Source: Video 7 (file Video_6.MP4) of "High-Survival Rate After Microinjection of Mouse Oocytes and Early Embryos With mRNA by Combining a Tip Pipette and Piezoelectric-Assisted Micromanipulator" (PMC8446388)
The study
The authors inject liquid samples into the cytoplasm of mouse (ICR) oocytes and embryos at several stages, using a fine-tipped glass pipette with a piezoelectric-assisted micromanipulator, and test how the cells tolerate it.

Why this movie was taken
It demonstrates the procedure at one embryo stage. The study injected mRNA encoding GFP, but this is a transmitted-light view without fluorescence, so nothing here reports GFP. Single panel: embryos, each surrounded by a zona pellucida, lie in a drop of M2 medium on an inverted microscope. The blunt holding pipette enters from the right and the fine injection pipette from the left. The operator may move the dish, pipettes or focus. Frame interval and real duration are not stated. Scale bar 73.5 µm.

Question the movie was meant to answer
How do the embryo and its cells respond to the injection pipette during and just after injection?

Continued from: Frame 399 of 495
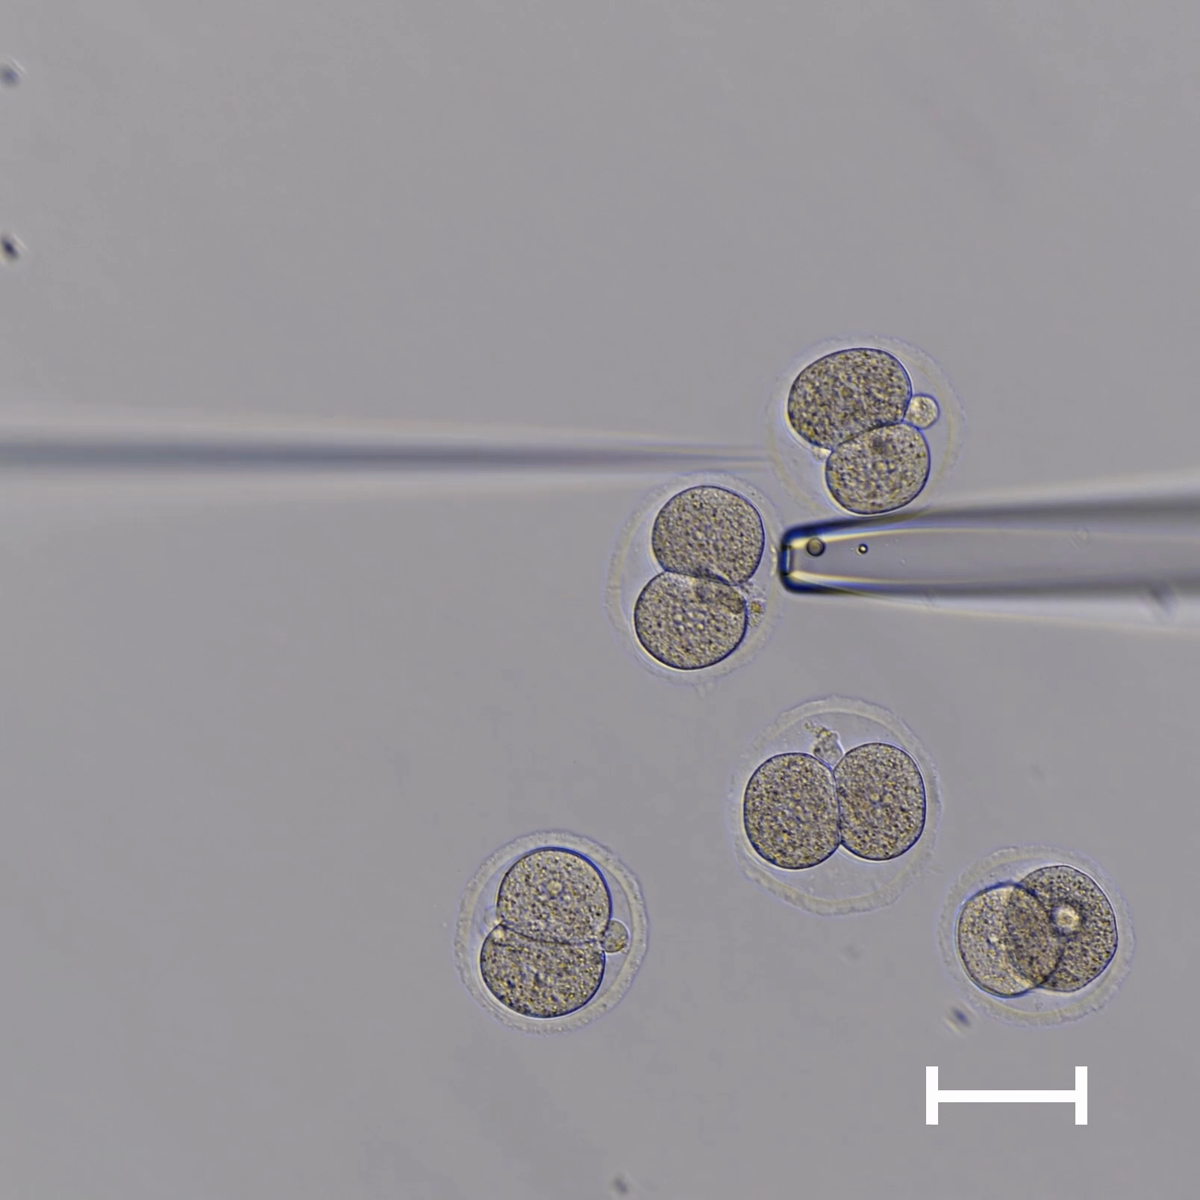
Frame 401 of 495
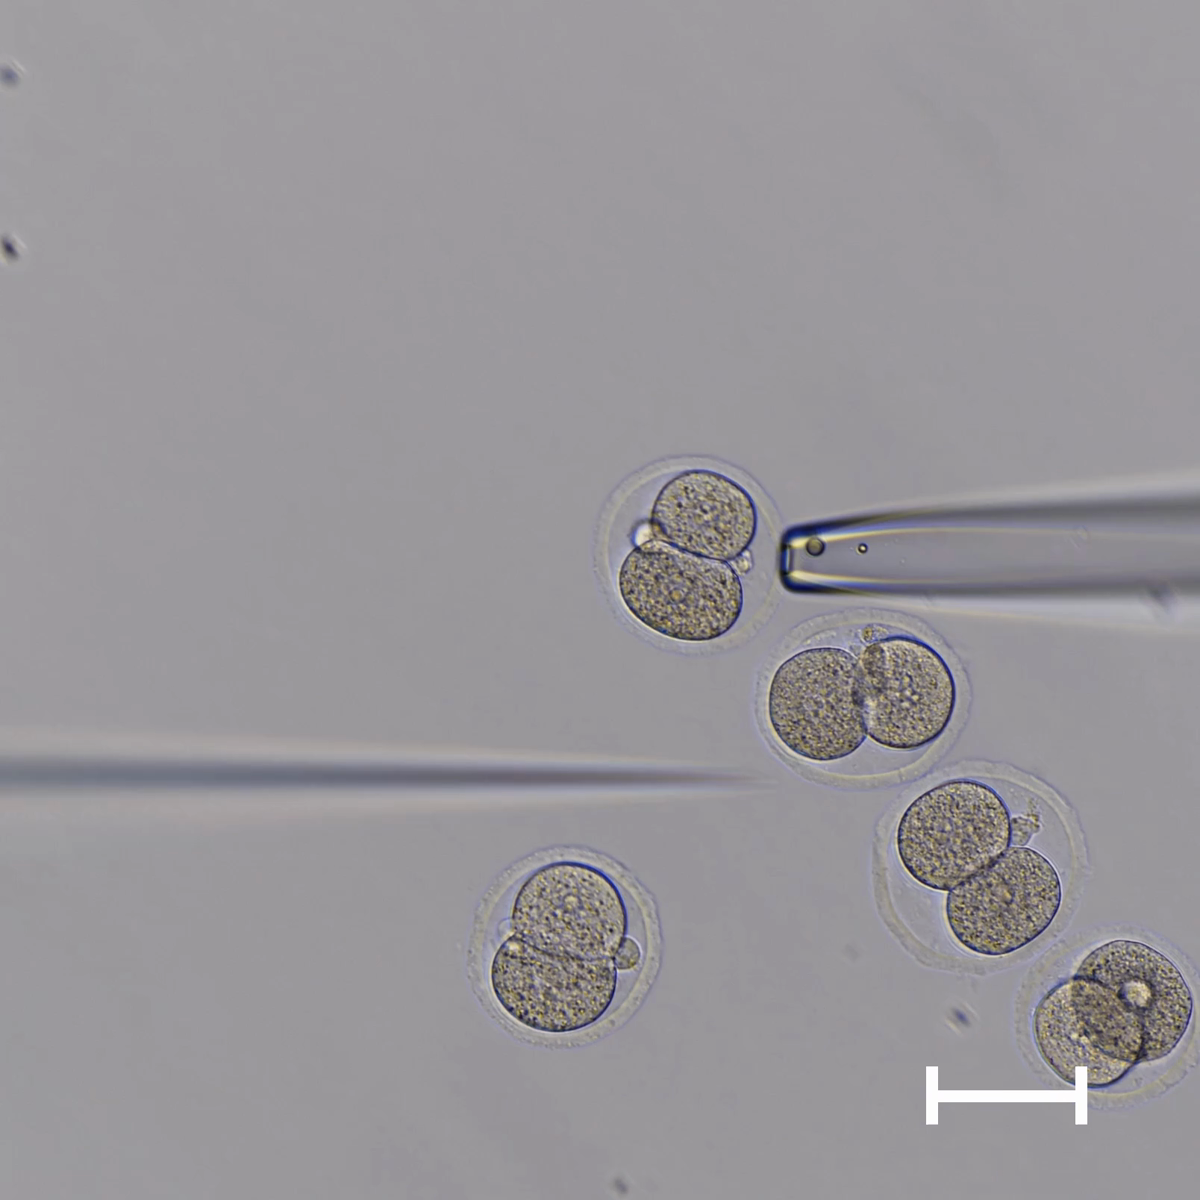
The operator swaps targets in one rapid sweep, and all five embryos ride through it as passive, sealed two-cell units. The fifth embryo swings round the tip of the holding pipette to its mouth, where its blastomeres and probable polar body have turned together by roughly 140°, as expected for rolling rather than cell movement. It has not yet been loaded, since the needle has passed well beyond it.

The fourth embryo is carried about 100 µm aside and turns by roughly a quarter turn, with both cells still joined, granular and unswollen. The pale spots travel with its former lower cell, as expected for a structure inside that cell. Because they were visible before it was loaded, they fit nucleolus precursor bodies and say nothing about delivery, which remains unproven.

The third and second embryos move about 75 and 55 µm, the first only about 10 µm. This gradient fits flow or coat-to-coat pushing, not a dish shift. All remain intact.

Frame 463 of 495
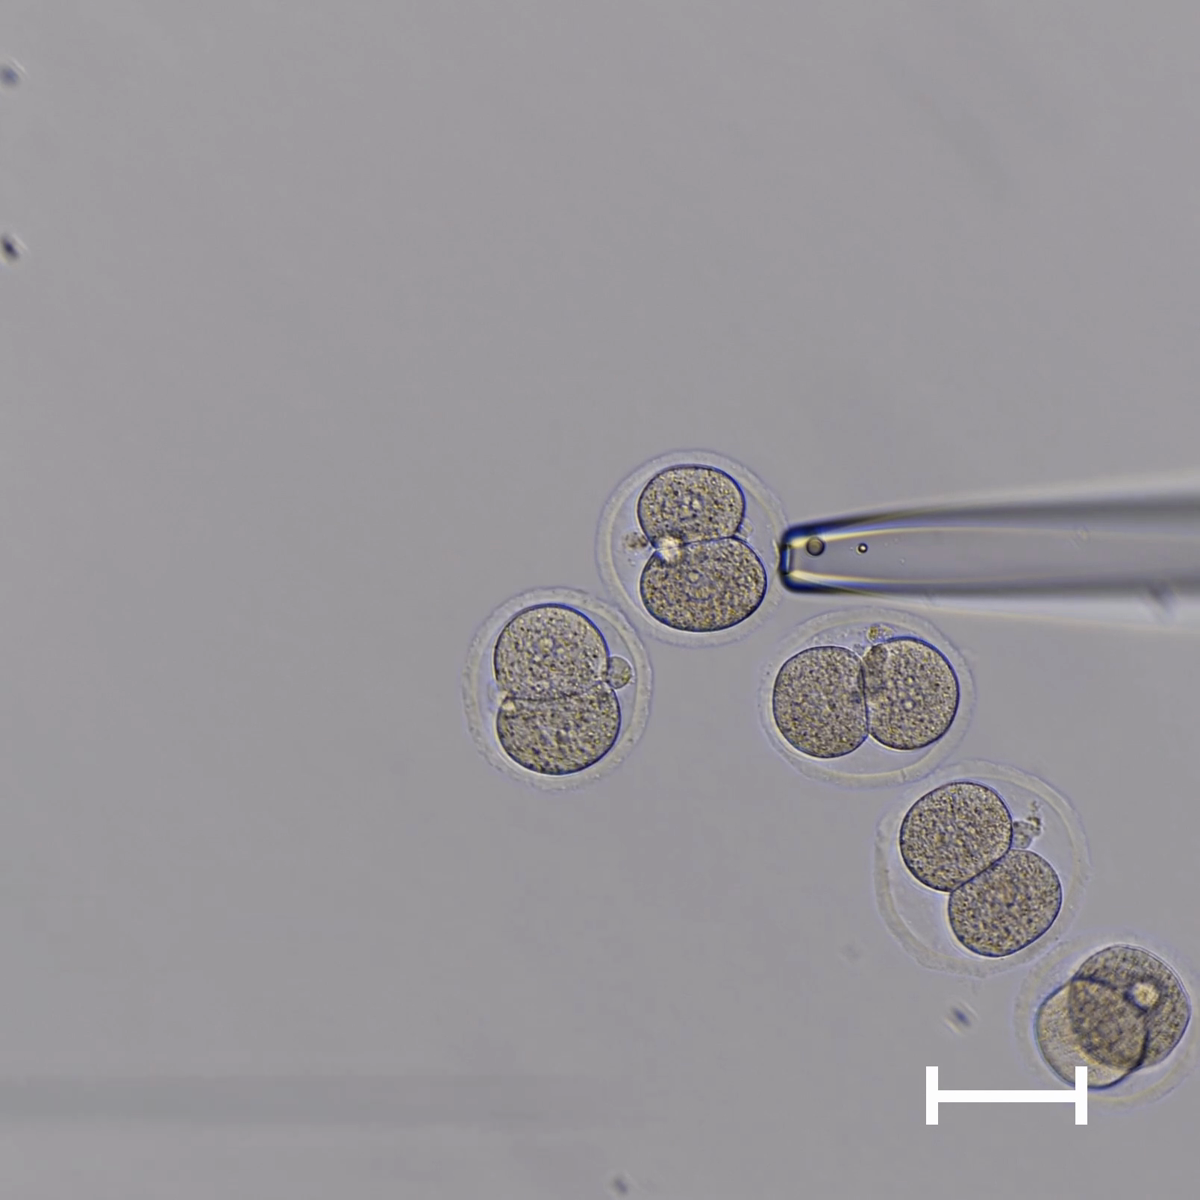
The fifth embryo takes the needle at its furrow and stays intact, rolling slightly under it rather than being pushed along. Before contact its cells and polar-body material roll together until the pair stands nearly upright. As the tip crosses the coat in projection, the cell outlines and coat shift only about 1–2 µm toward the holder. The bright round body over the furrow, probably a polar body, travels about 12 µm the same way, stays there while the needle dwells, and returns to within about 2 µm of its place as the needle retracts. It probably rides a small reversible roll of the pair, though the needle could also have pushed the body itself. Both cells remain granular, unswollen and tightly joined, with no inward dent at the tip. Entry, followed by resealing, is therefore still unproven.

Similar pale spots near the cell centres also show in this embryo and in the one lying apart. This again fits normal structures, perhaps nucleolar bodies within nuclei, rather than injected fluid.

Late in the interval, after the needle has left the embryo, its next sweep carries the embryo lying apart about 120 µm to the fifth's side, its cells turning only slightly as a pair. The others barely move, so local flow or needle contact fits better than dish motion. No embryo shows lysis.

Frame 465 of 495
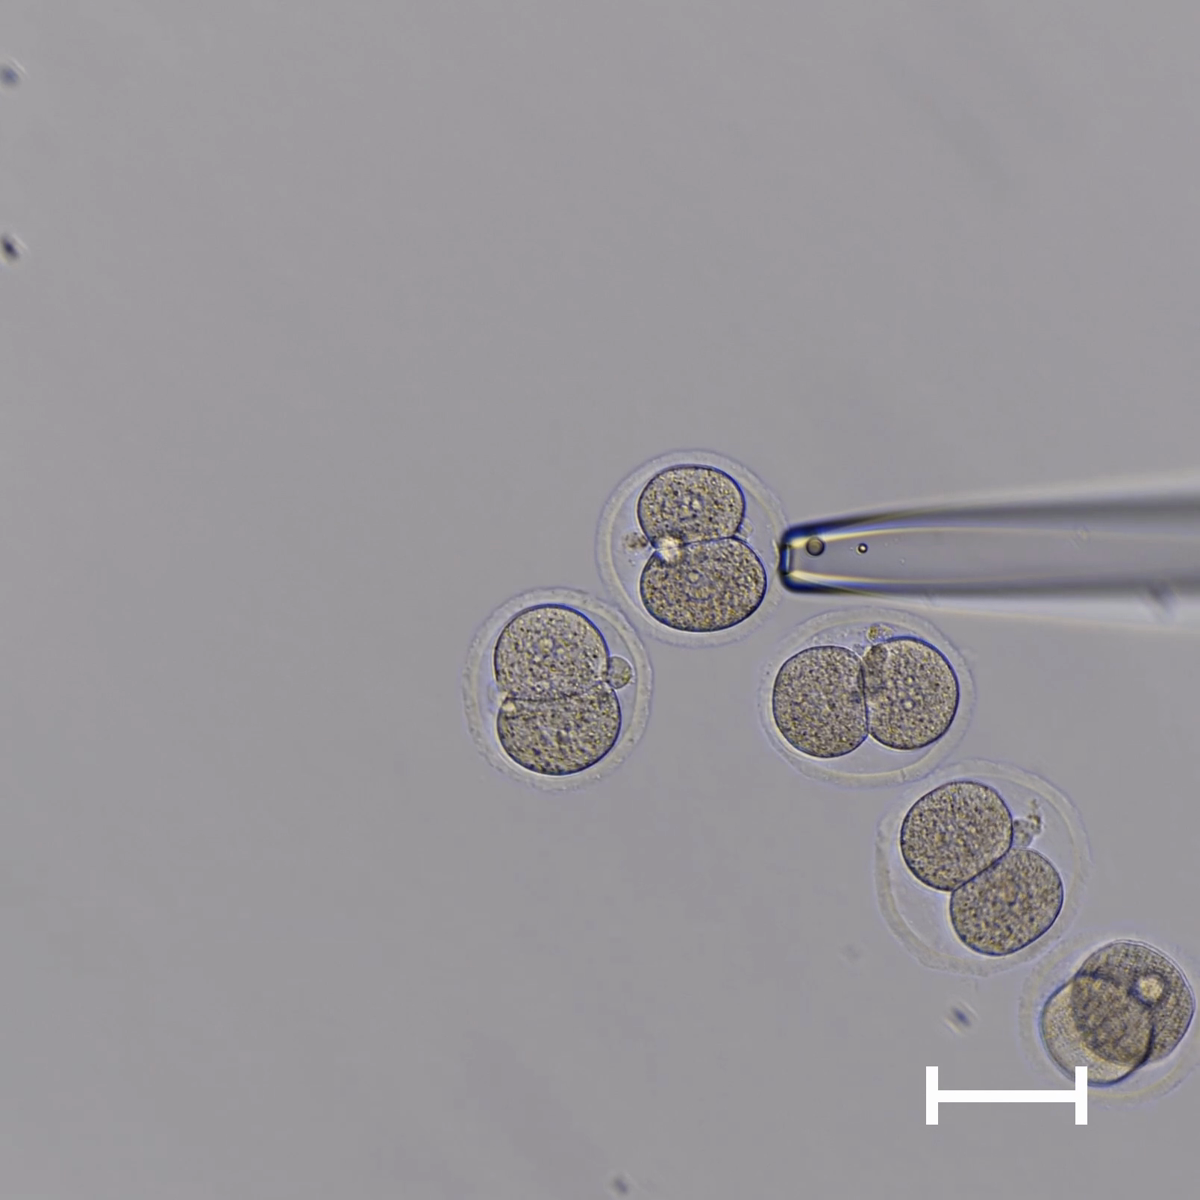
With the needle gone, all five embryos are unloaded and essentially at rest. This is the first view of the whole set after handling. The fifth embryo stays beside the holding pipette with no further recoil, so its small elastic response was already complete. Its cells, like those of the three embryos nearest it, keep smooth outlines, granular cytoplasm and close contact, with no swelling or leakage, but two frames add little evidence against slow damage.

Only the outermost embryo clearly drifts, by about 3 µm, while its neighbours barely move. Residual flow from the departing needle probably carries it. Its overlapping cells and the pale round body move together without turning, which fits a polar body seen in projection. Its lower cell looks paler where it does not overlap its sister. A different focal depth probably explains this, since the outline remains closed and unswollen, but cytoplasmic damage there is harder to judge.

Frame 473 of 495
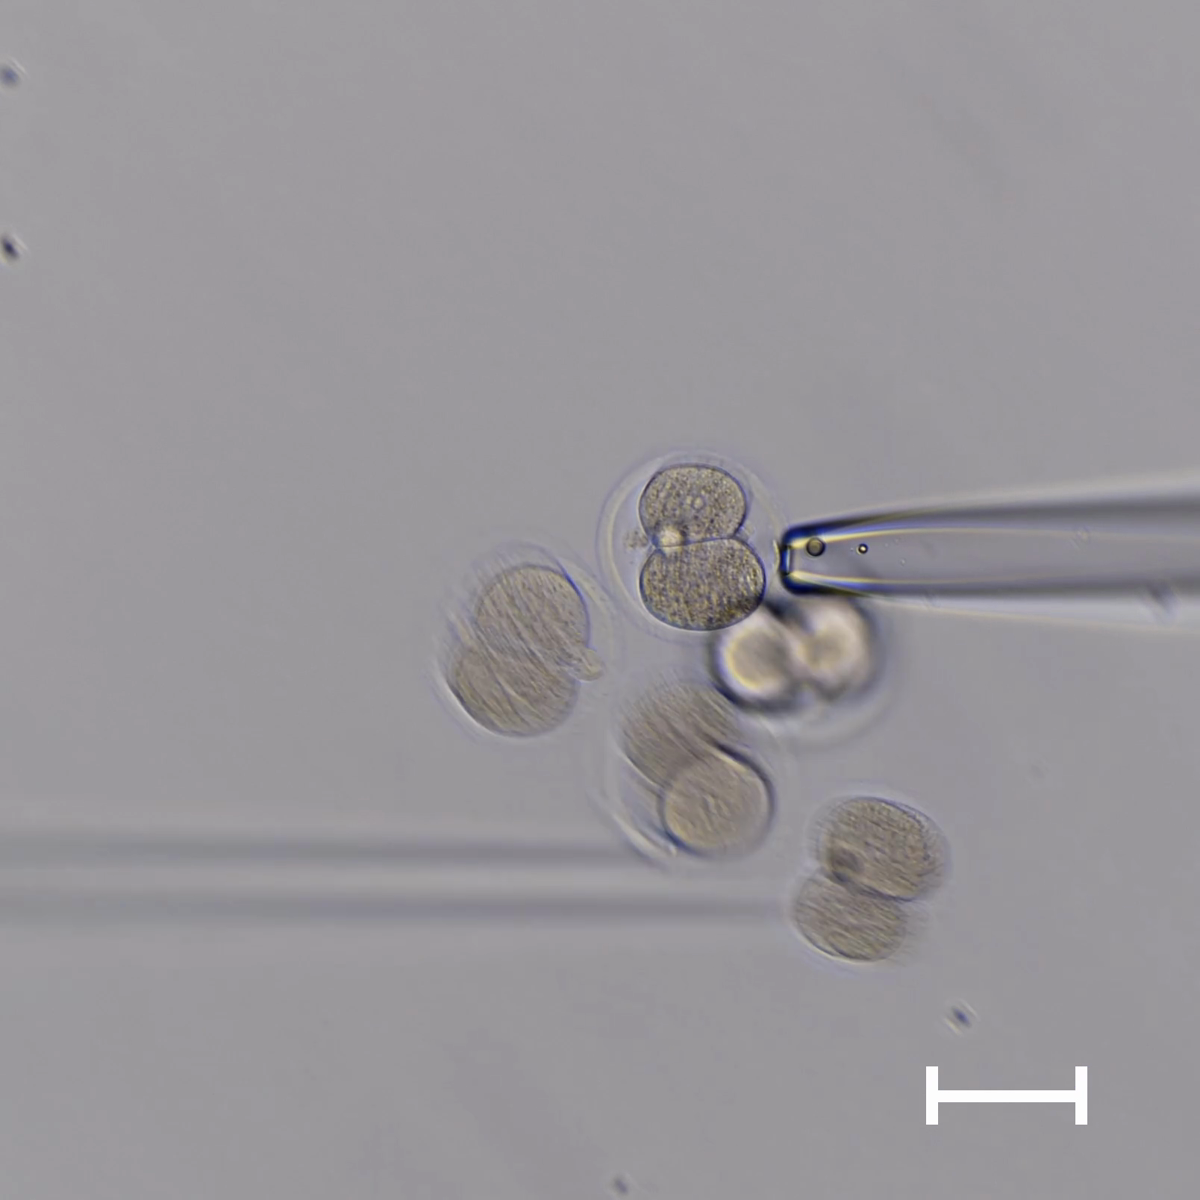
All five embryos, now fully handled, are herded together as intact two-cell units. The needle makes two quick sweeps with a pause between, carrying the outermost embryo about 140 µm toward the holder in two nearly equal steps. Its neighbour travels similarly and rolls until its cells are almost stacked, then apart again, while the fifth embryo barely moves beside the holding pipette. This uneven transport fits needle contact, coat-to-coat pushing and flow.

During the pause the outermost embryo turns into clear view, with two evenly granular, unswollen blastomeres in tight contact and a round body at the furrow. This supports focal depth as the cause of its earlier pale cell and a polar body as the identity of the pale spot, and further weakens the case for lysis.

The embryo crowded below the holder develops bright centres and dark rims as it leaves the focal plane, probably wedged up or down by the push. That is defocus rather than cytoplasmic loss, but its membrane integrity cannot be judged here.

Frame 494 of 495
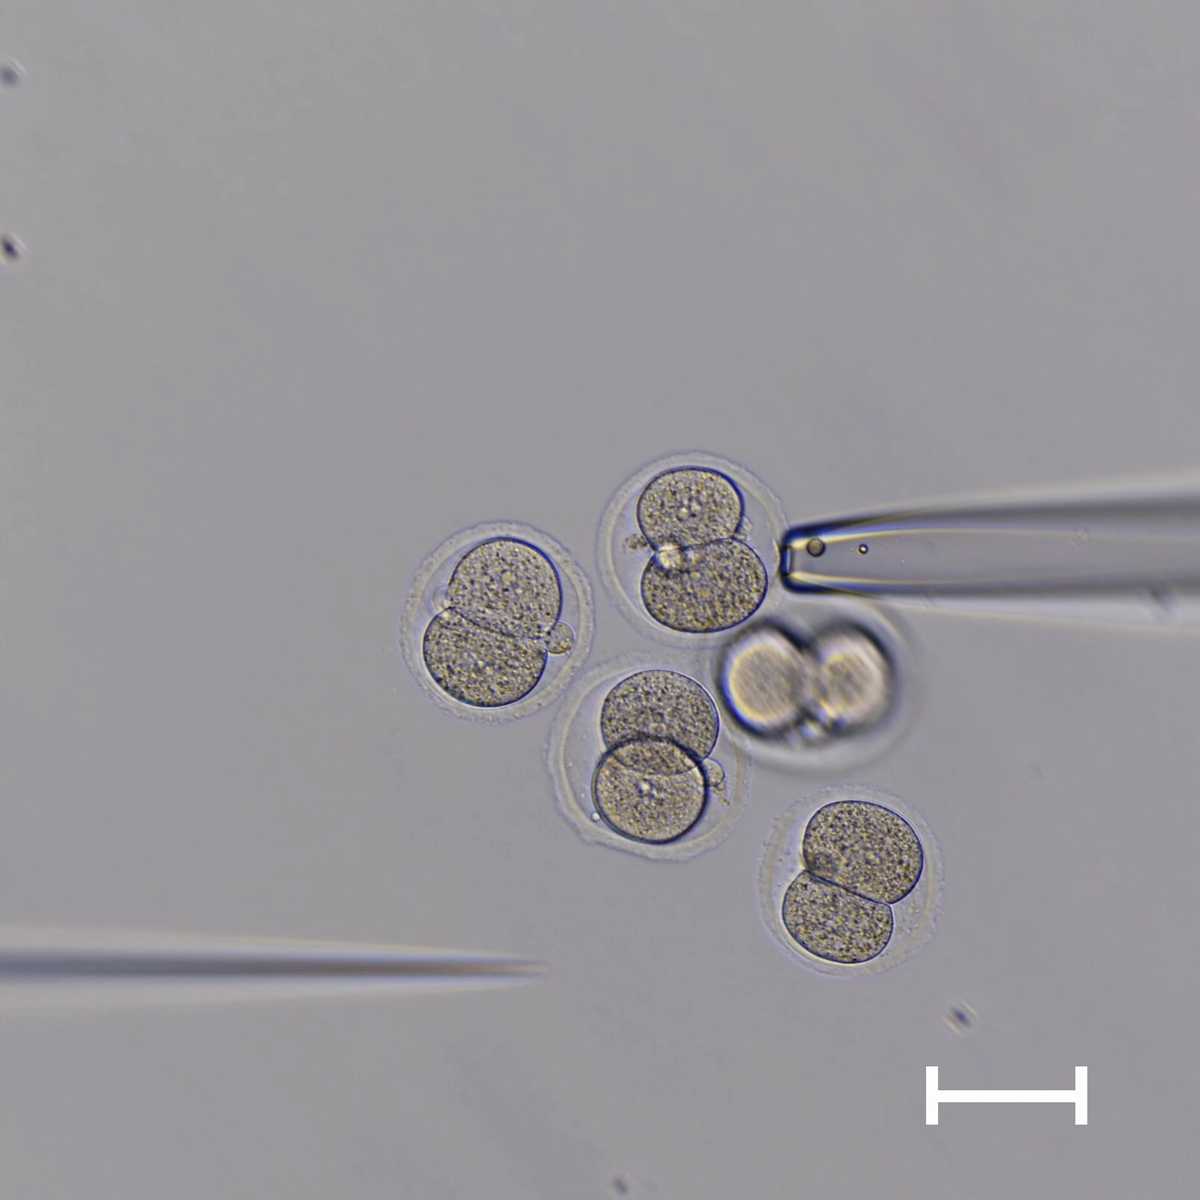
The five handled embryos come to rest as soon as the needle withdraws. They shift by up to about 20 µm and roll slightly as it leaves, then stop with no further drift, as expected for passive bodies in a fluid where viscosity quickly damps motion.

Four are now sharp: their blastomeres are granular, unswollen and still joined, and the zonae closed. The embryo with overlapping cells has two complete outlines, so the overlap is projection, not fusion. Clustered pale spots inside its lower cell and the fifth embryo's upper cell again suggest normal nuclear structures rather than injected fluid.

The crowded embryo stays defocused without settling. If its neighbours rest on the dish floor, it is probably propped above them, but its membranes cannot be judged.

Overall, loading was small and reversible, and no lysis is visible. That fits rapid resealing, but membrane entry and delivery remain unproven; GFP expression and continued cleavage would be needed to show successful delivery and later viability.

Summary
Each embryo is a pair of blastomeres inside an elastic zona pellucida. The perivitelline fluid lets the pair shift slightly, while cell contact keeps it together. An injection must cross the zona and then one plasma membrane with its actin cortex, and the cell survives only if it reseals the wound quickly. The movie gives no real time, so times are frame numbers.

Five embryos were handled in turn. The first was loaded at frame 78 and had recoiled by 87. The second was loaded and recovered between 116 and 178, and the third was loaded at 272 and had recovered by 302. The fourth was loaded at 373 and had recoiled by 399, and the fifth was loaded and recovered between 401 and 463, mainly by a small roll. Cells and zona typically moved 3–10 µm together, held still under the needle, then returned. Between targets, flow and contact rolled the embryos as passive units; apparent extra cells at 210 were blended frames. At 494 four embryos were sharp and intact; the fourth one handled was out of focus.

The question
The movie answers this partly. During loading the zona and blastomeres yield a few micrometres and may tilt or roll (frames 78, 178, 272, 373, 463). They recoil as the needle leaves (87, 302, 399), so the deformation is mostly elastic, although part of the motion is the whole embryo shifting on the holding pipette. In the fourth embryo the lower cell's edge bends inward around the tip and rounds up on withdrawal (373–399). No swelling, leakage, lysis or cell separation is visible afterwards (88, 311, 401, 463, 494), which fits short-term tolerance and quick resealing.

Entry is probable in the first embryo, where the fine tip lies about 25 µm inside the upper cell's outline without a membrane pocket (78), but the tip could lie over or under the cell. In the others it is not shown, and no frame has a spreading bolus. Pale spots in the cells were present before loading in the second and fourth embryos, so they do not report delivery. Slow damage and later development are untested: in bovine oocytes, membrane damage from piezo pulses was seen after 24 hours rather than at once (PMC12401136). One embryo cannot be judged at the end.

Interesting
1. Polar-body-like material sits at or near the furrow in most embryos (frames 1, 399, 494). The first cleavage plane may form near the polar body, or the body may slide into the furrow as a groove opens. I am confident of the position when the furrow lies in view, but not of the cause. Filming from zygote to two cells with labelled membranes and a marked zona would separate these.

2. This material is a smooth sphere in some embryos and rough or fragmented in others (compare the embryos at 399). It could be a degenerating polar body or cell debris. I am moderately sure of the difference; DNA and membrane dyes with a caspase reporter would test it.

3. The needle meets two different cell edges: in the first embryo it lies deep within the outline with no pocket (78), while in the fourth the edge dents and stays bent (373–399). The first membrane may have been pierced and the fourth only stretched, or the tips lay at different heights. I am sure of the dent and fairly sure of the tip line, but not of the cause; a membrane dye with a co-injected fluorescent dextran, imaged in three dimensions, would decide.

